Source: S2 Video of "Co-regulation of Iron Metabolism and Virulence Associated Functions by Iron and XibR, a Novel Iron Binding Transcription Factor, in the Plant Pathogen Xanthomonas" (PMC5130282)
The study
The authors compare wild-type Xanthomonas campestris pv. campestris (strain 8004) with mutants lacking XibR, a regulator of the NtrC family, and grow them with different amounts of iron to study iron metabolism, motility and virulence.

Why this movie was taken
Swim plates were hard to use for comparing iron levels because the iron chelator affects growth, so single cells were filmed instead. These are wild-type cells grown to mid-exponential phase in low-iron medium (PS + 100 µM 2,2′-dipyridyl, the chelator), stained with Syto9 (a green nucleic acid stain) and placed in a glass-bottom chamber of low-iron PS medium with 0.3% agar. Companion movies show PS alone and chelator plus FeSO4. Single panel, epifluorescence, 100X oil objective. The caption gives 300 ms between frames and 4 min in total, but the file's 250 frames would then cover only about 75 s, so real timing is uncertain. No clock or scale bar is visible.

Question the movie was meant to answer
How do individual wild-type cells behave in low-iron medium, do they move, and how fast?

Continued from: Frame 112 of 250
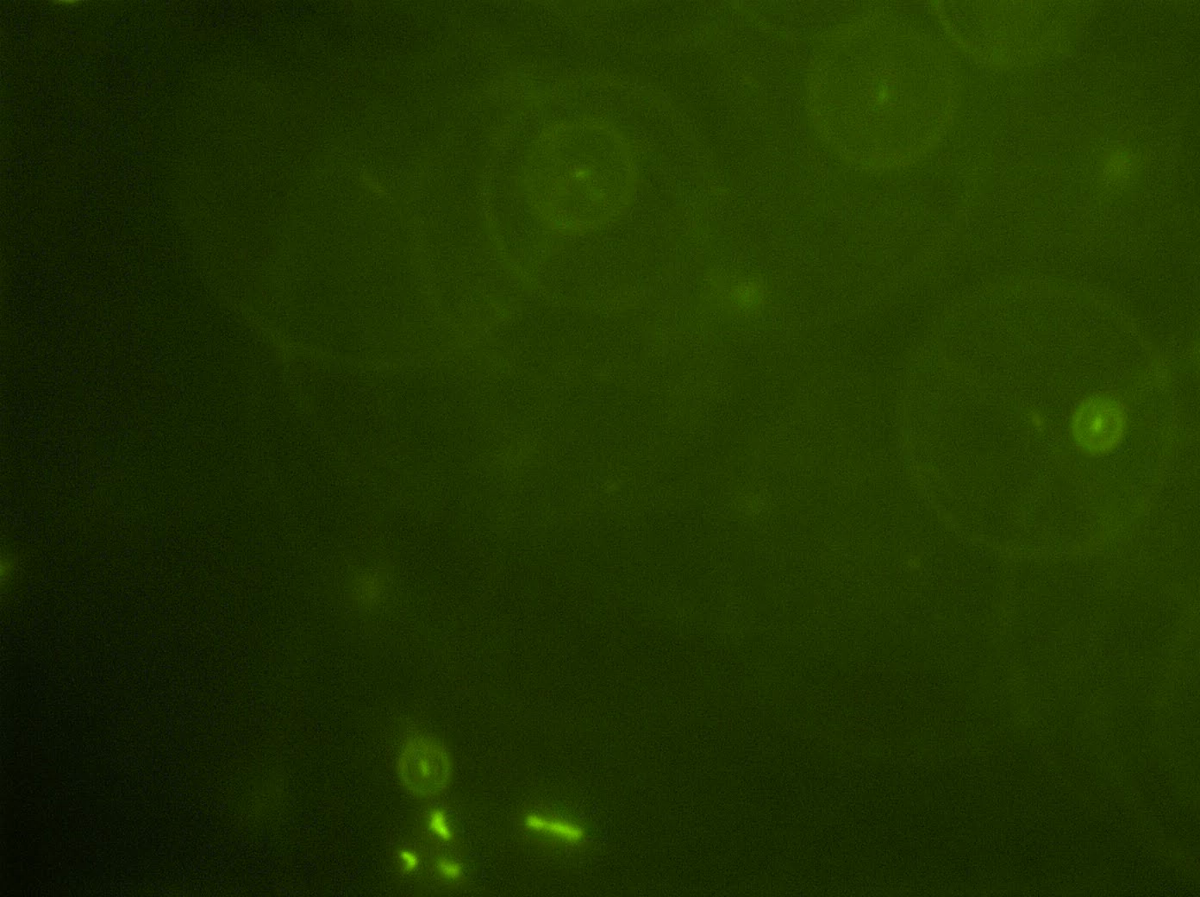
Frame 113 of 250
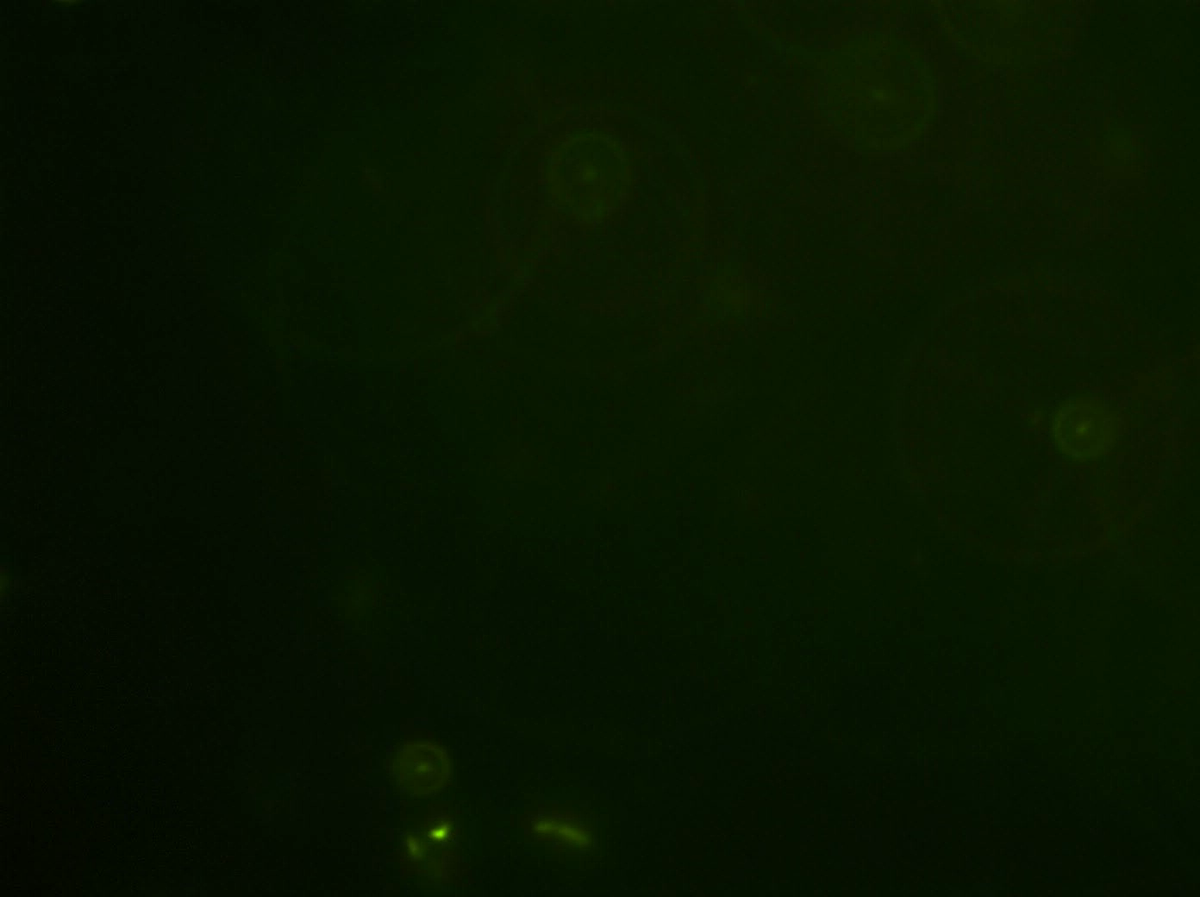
The cells make one more random step with no flagella-driven run. Every cell that stays clear shifts by less than about one body length, including the cell on the far side, while the long rod slips sideways only slightly and tilts a little. The two short rods that looked V- or Y-shaped now appear as simple rods at new angles, which supports reading those shapes as cells caught while turning. The third rod in that group has almost faded from view, probably by leaving focus, though dimmer illumination also hides it.

Movement in depth is also evident: the defocus rings of the two upper cells shrink, while those of the far-side and lower-left cells widen slightly. Independent diffusion in depth could produce this, although a small focus shift could contribute if the cells lie on opposite sides of the focal plane.

The long rod remains bent, and a faint waist still separates its two segments at the same place, so both the bend and the dividing pair look real. Cells and background dim together, so stain loss is not implied.

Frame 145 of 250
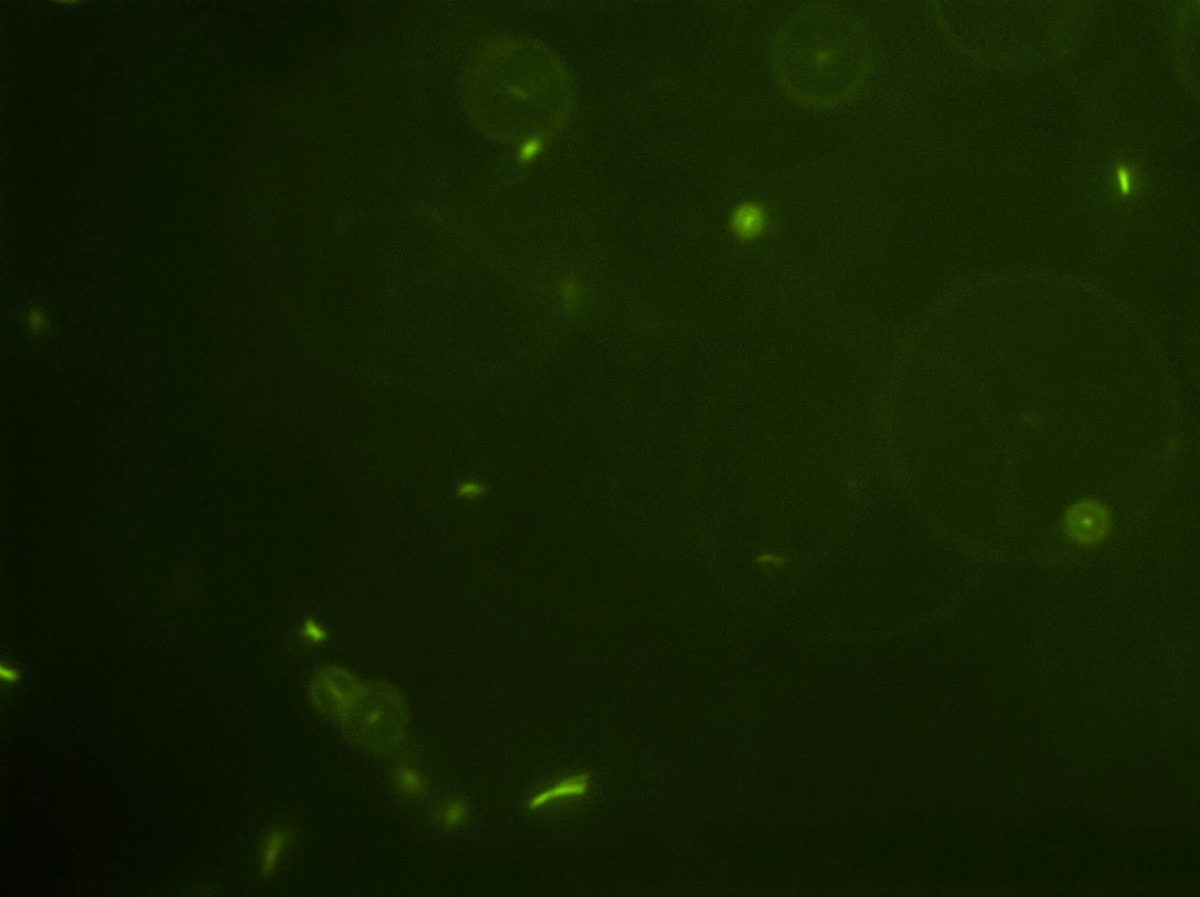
The cells keep diffusing with no flagella-driven run, even over this longer stretch. The far-side cell first drifts two or three body lengths, swings sideways by about three more, then returns, ending only about four from where it began. The cell in the upper middle similarly doubles back before coming to rest nearby. At the far upper edge, a hazy cell shifts little more than one body length as it sharpens into a clear rod, so cells enter the focal plane by slow wandering in depth, not by swimming in.

More cells now occupy the lower-left group, but they are probably passing one another at different depths rather than aggregating: two that look in contact late in the interval soon appear as overlapping defocus rings of different sizes.

The long rod turns repeatedly, reversing its tilt, while its centre shifts less than its length. Its forked end is probably rotation during exposure, whereas its two segments recur at several orientations, supporting a dividing pair.

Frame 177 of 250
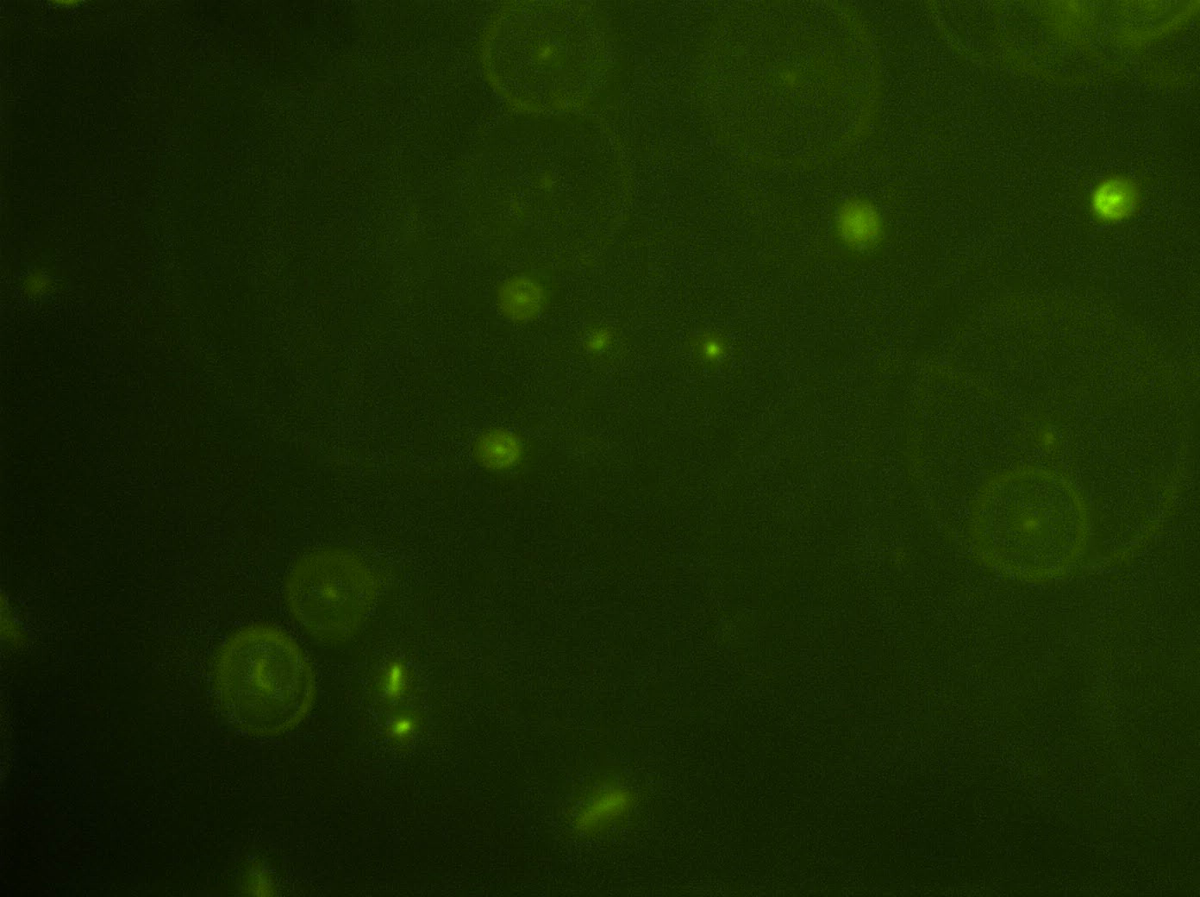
The cells keep diffusing, and their encounters do not lead to aggregation. Two short rods in the lower-left group come side by side, seem to touch while both are near focus, then separate with new orientations. They shift the same way by two or three body lengths, so weak local drift may add to diffusion.

The upper-middle cell moves four or five body lengths sideways early on, then hovers. Even at 300 ms per frame, this averages about one body length per second. The far-side cell goes one way, then partly returns as it defocuses, while the cell above it turns almost on the spot before blurring. The long rod repeatedly reverses its tilt but shifts less than its length.

Two central cells sharpen gradually into focus. Two others leave it early. The one near the top acquires a ring and is then lost among overlapping rings; the one right of centre fades, and a faint spot, probably the same cell, shows again within about one body length a few seconds later. Both therefore seem to sink out of focus rather than swim away. No sustained run is visible.

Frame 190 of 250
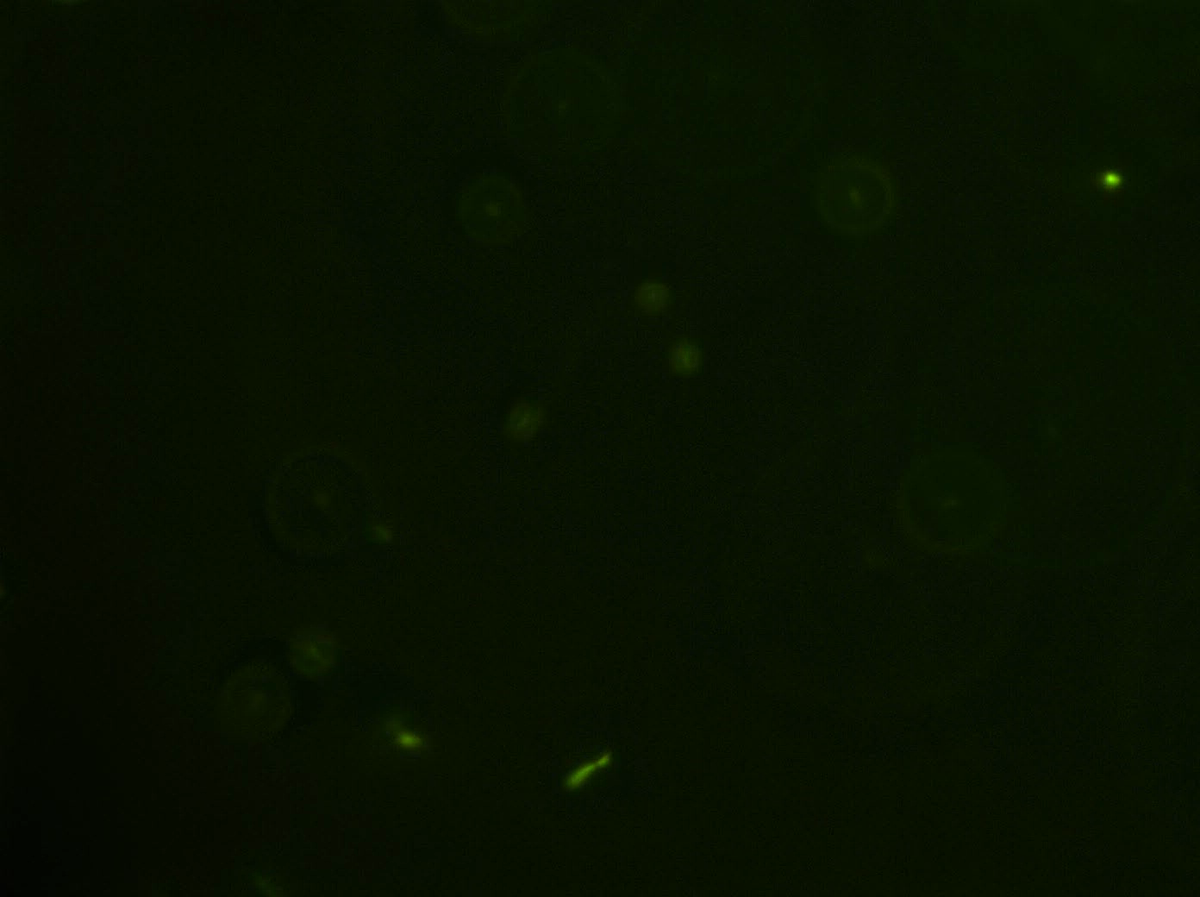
The cells still wander by diffusion, and no flagella-driven run appears. Of the two central cells, one travels a looping path of roughly eleven body lengths, turning twice, yet ends only about one from its start; the other moves steadily away, then partly returns. Thermal steps cancel in this way, so path length would overstate speed here. The largest steps, around two body lengths over two frames, are generous for diffusion at 300 ms per frame; weak drift or a longer true interval could contribute.

The lower-left pair meets again, overlapping as one X-shaped body before two cells separate, so contact again leads to no lasting adhesion. One then defocuses, and its identity becomes uncertain. The cell near the upper far side turns and sharpens to a compact spot, probably end-on, while barely travelling.

The long rod reverses its tilt repeatedly but shifts less than its length. Its two segments and waist recur clearly, strengthening the dividing-pair reading.

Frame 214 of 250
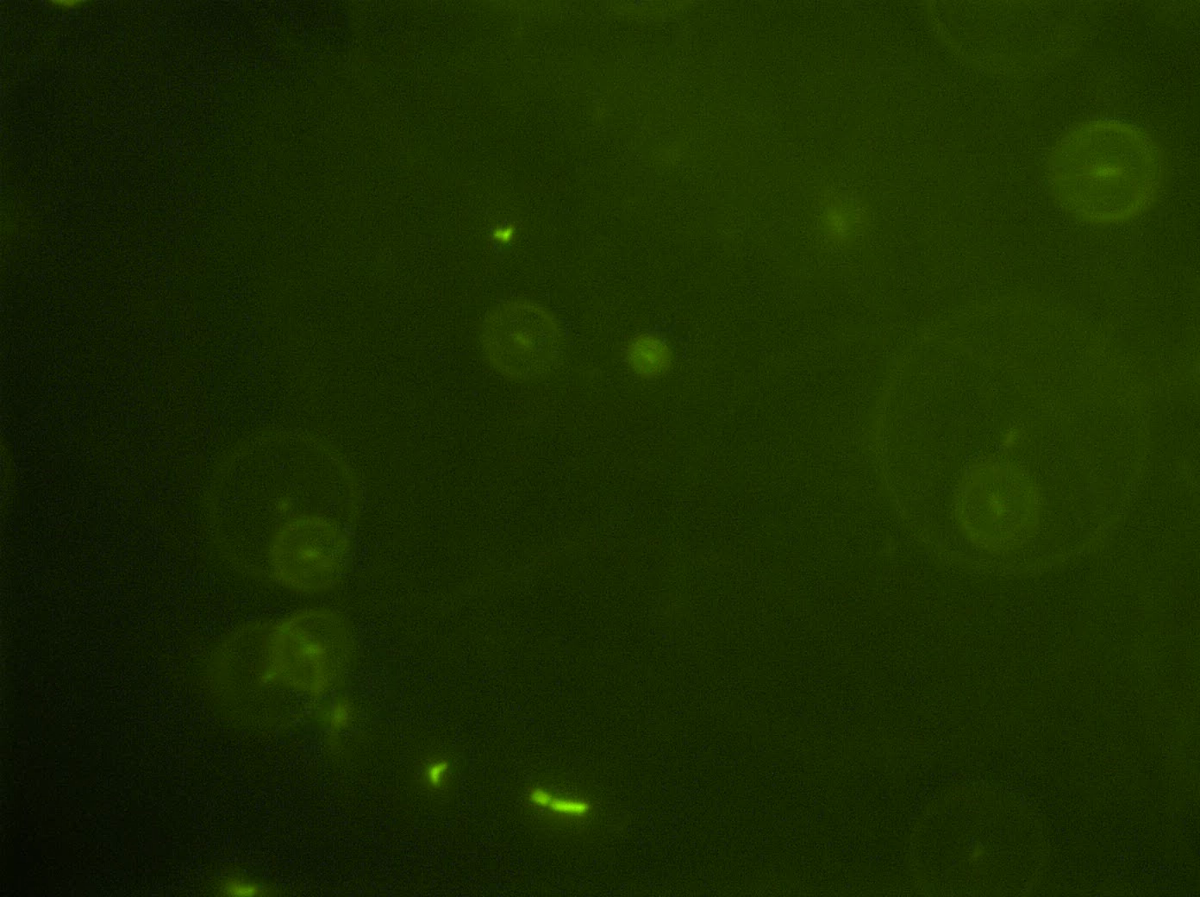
The cells keep diffusing in all three dimensions, with no flagella-driven run. Two short rods cross the focal plane in opposite directions: the one right of centre goes from ringed to sharp to a ringless haze, while one at left goes from ringless haze through sharp focus to a widening ring. A focus shift would move both the same way, so these cells must be moving independently in depth, which makes the same reading of frame 113 more likely.

The left cell and the lowest of the three central cells each travel three or four body lengths, well under one per second at 300 ms per frame. The upper far-side cell turns and defocuses while barely travelling sideways.

The long rod blurs and returns while tumbling, shifting about three quarters of its length, so firm attachment to glass is unlikely. Its two segments now look clearly unequal and hinged; foreshortening of one daughter, or two differently sized cells joined, could explain this. V-shaped short rods reappear in this brighter frame, again suggesting rotation during exposure.

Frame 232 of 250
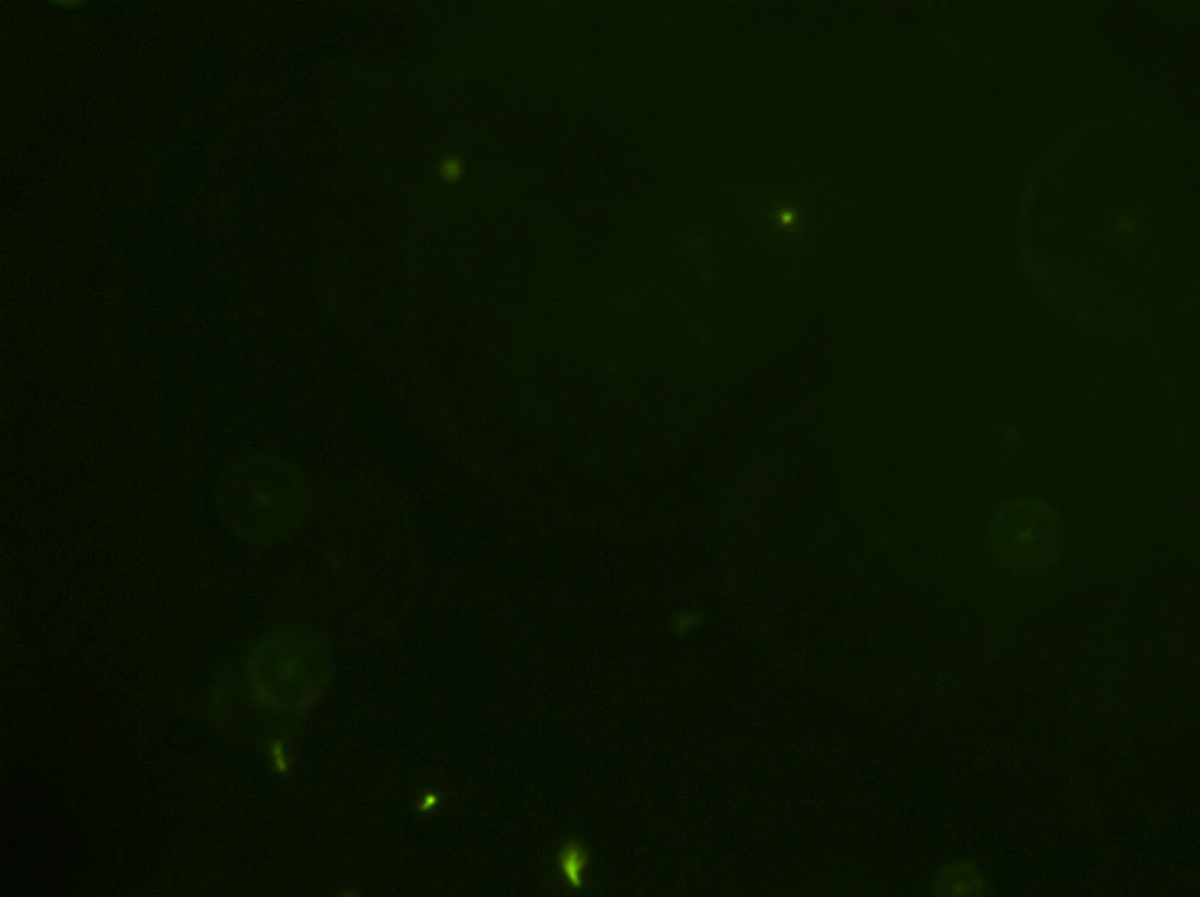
The cells still move without a sustained flagella-driven run, though one makes a burst as large as any so far. In the first three frames after frame 214, the upper-middle cell shifts almost four body lengths, then slows, doubles back and hovers. At 300 ms per frame, that is about four lengths per second, similar to the quickest few frames of the long drift near frame 72 and generous for pure diffusion. Other cells do not move with it, so a flow across the field fits poorly. A chance run, a longer true interval or local drift may contribute, and a brief, weak push from a flagellum cannot be excluded.

Movement in depth also reverses. The cell right of centre returns from ringless haze to a compact spot, probably end-on, and the far-side cell's ring widens, then shrinks, while the upper far-side cell keeps defocusing. Random wandering explains this better than directed swimming.

The long rod swings from horizontal through steep to diagonal and back, while its centre drifts by about one of its own lengths. This further weakens the tether idea. Its two parallel bars midway probably reflect defocus rather than separated daughters. Dimming again affects the whole field.

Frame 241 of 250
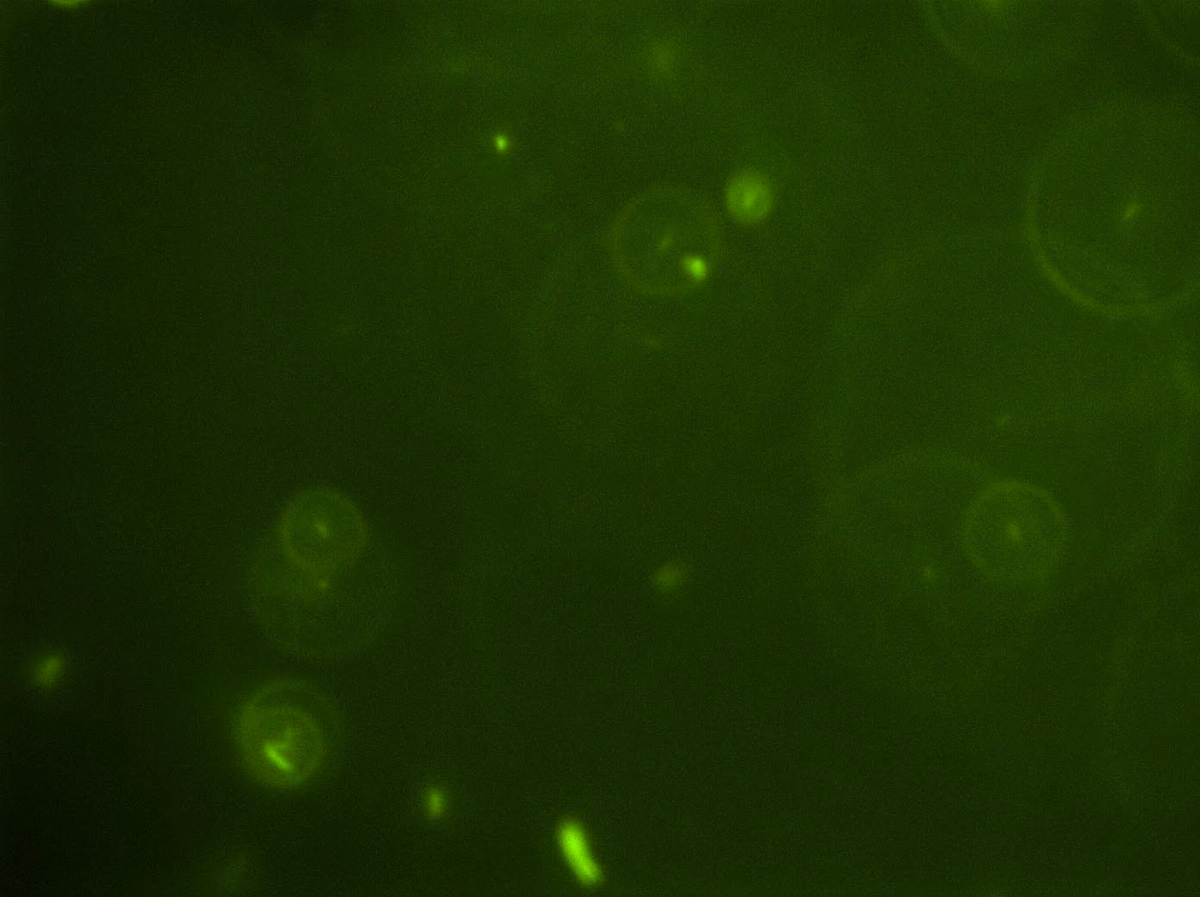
The cells remain dispersed by diffusion with no sustained flagella-driven run. The upper-middle cell does not repeat its earlier burst: it hovers, then edges about two body lengths away while refocusing. That makes a flagellar push less likely, though it cannot exclude one brief push. The far-side cell drifts out, turns and ends close to its start, and the small rod beside the long one also returns almost to its place after a single step of more than one length.

Depth motion reverses too: a cell in the upper centre comes into focus, acquires a ring, then sharpens again. In the lower-left group, defocused cells shift over a rod that pivots in place, but their differing rings indicate different depths, not aggregation. That rod repeatedly shows two segments, so it may be a second dividing pair.

The long rod swings through horizontal to diagonal with little net travel. Its waist is unclear now, probably from defocus. The brighter field exposes more deep-lying cells, not new growth.

